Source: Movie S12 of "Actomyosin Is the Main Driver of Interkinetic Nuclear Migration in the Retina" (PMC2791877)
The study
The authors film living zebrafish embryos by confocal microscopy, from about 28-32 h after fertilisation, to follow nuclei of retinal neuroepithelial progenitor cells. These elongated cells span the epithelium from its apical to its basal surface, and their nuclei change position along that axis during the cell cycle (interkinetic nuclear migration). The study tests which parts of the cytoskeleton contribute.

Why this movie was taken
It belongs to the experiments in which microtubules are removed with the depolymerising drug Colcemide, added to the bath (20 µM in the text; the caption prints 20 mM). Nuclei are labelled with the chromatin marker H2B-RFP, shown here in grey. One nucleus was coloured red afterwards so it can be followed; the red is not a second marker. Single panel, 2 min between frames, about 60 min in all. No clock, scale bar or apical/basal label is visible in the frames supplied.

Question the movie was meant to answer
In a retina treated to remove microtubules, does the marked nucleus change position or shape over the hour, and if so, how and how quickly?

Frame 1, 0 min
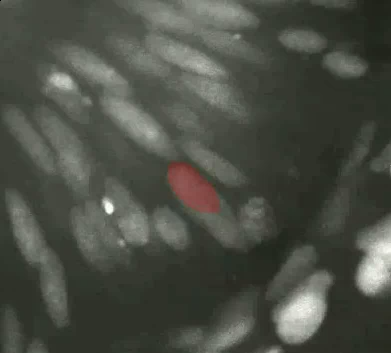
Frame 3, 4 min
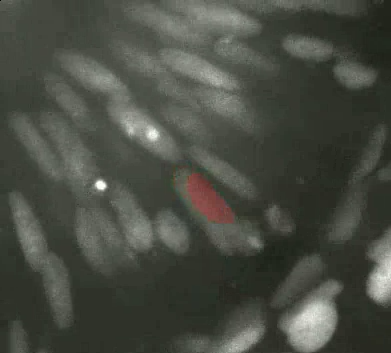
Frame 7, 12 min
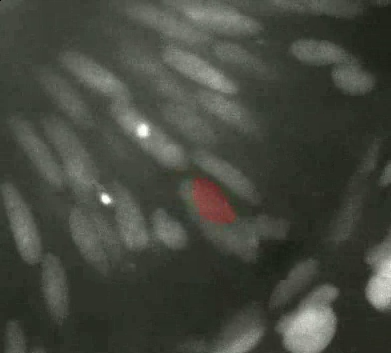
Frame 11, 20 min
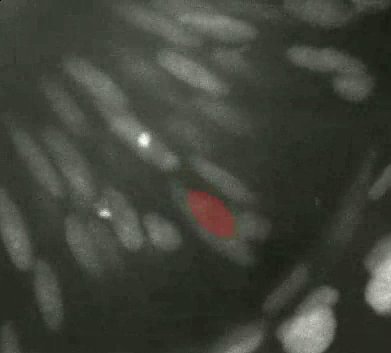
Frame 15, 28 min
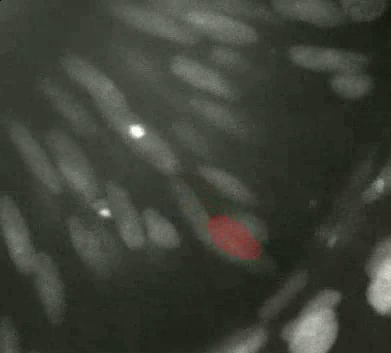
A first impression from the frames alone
A possible mitotic exit despite Colcemide, without other obvious arrested mitoses at the edge. A rounded, coarsely clumped nucleus at 0 min becomes irregular at 2 min. By 4-6 min there is a compact body nearer the gap and a smaller bright piece at the tip of a pale nucleus. Both lose brightness, and by 12-20 min the larger body is smooth and pale. Established knowledge: an effective spindle poison should hold such a cell with condensed chromosomes. The visible edge also lacks a row of rounded, condensed nuclei. Inference: the spindle may still have worked, the cell may have slipped out of mitosis with unequal chromatin masses, or it may have died. The first possibility would make this hour a weak test of microtubule independence; slippage would be a drug effect.

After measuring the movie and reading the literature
Possible mitotic exit two hours into Colcemide
In one cell beside the marked nucleus, clumped chromatin parts into two unequal pieces and becomes smooth about two hours into the drug, when microtubules are probably fading but not gone; whether a spindle did this was not tested.

What could not be tested comes first: the movie has chromatin only, in one view, so neither a spindle nor cell death can be shown. In the EB3 movie S10, 0 of 2 cells in mitosis after 108 min divided: one had two EB3 foci at about 110 min, blurred to a single patch by about 140 and faded by about 158; the other stayed stuck from about 160 min.

What is seen is one event. A clumped round nucleus ahead of the marked one has fine texture 0.12-0.13 for 6 min, against 0.050-0.078 in three interphase nuclei, and reaches their level at about 16-18 min. A bright piece and a compact body move from 19 to 34 px apart in one interval; a whole-field jump at that moment does not alter this distance. The piece fades by 14 min; a smooth pale nucleus stays where the body was. The first reader's description is therefore confirmed.

The cause is less certain. The tempo resembles the one untreated mitosis I measured, where a bar becomes two in 2 min and dims within 8-16 min. But the bright piece carries only 8-9% of the body's brightness, or 29% at most. That speaks against a clean equal division, unless most of the second daughter is hidden. I give a failing but working spindle 0.45, slippage or abnormal exit 0.2, death 0.2, overlap 0.15.

The timing is the useful part. Fig 5D labels this movie 124-174 min; Methods use tracks only beyond 120 min after drug. That the label counts from drug addition is inferred. The paper says EB3 is undetectable only by 180 min. In S10, three of three regions still exceed their final EB3 texture at 124-140 min, though bleaching and gain are uncorrected, and paired foci persist at about 150-170 min. This hour may therefore fall within partial loss of microtubules, whichever explanation holds for the cell.

The paper shows the clumped cell in Fig 5D without comment, and reports early division followed by arrest. Figs 3 and 4 plot Colcemide migration without splitting it by time in drug. The nearest other paper opened, PMC3814721, describes delayed retinal mitoses that later finish at near-normal speed after loss of spindle genes.

The claim covers one cell in one embryo. It does not challenge the wider conclusion, which also rests on S11, filmed from 3 h 36. Imaging EB3 and H2B together, with migration split at 180 min, would decide it.

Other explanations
Mitotic slippage or an abnormal exit with an unequal fragment, 0.2. For: unequal pieces, no plate, drug present, S10 cells fail. Against: slippage alone should not part chromatin by about 15 px in 2 min; time in arrest is unknown.

Cell death or a shed fragment, 0.2. For: bright debris is common in this field, the 0 min body is lobed, the small piece is compact. Against: the main body becomes smooth and a pale nucleus remains in its place to 58 min. No caspase test.

Overlap of different nuclei or a focus change, 0.15. For: field jump at the same interval; the spot lies on another nucleus. Against: the spot is already on the clumped ring at 2 min, and interphase neighbours keep their texture.

Few arrested cells at the edge: weak evidence. About 25 nuclei and a cycle of 8-10 h (general knowledge) predict about one or fewer if arrest begins near 110-120 min (inference).

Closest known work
PMC2791877 (opened; source paper): same drug, tissue and marker, with early divisions and later arrest. Left as new: one candidate exit at about 124-140 min, and the remark on when Fig 5D was taken.

PMC3814721 (opened, passages): nearest other paper opened. Zebrafish retina at about 30 hpf, H2B-labelled; loss of spindle genes delays prometaphase, and cells that do proceed complete later stages at near-normal speed. Differs: genetic loss, not Colcemide.

PMC7098889 and PMC2946930 (not opened, search abstracts only): slippage under mitotic arrest in other systems.

Searches cover openly licensed titles and abstracts only and found no closer case; this does not prove absence.

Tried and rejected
Absolute motion of the body toward the gap: rejected because of the field jump. Segmentation for a second daughter: merged with neighbours, uninformative. Equal halves: tested by integrated brightness and came out against. A dividing counterpart after 108 min in S10: 0 of 2, against. S1 texture after anaphase does not fall as it does here (0.13 at frames 97-103, about 0.11 later), because the mask merges two daughters; so texture decay is not matched in the control, only shape and tempo. EB3 value at 160 min (0.351) is driven by a bright spot; the recalculation in a check excludes the top 0.5% of filtered pixels. Counting arrests in S11: not testable.

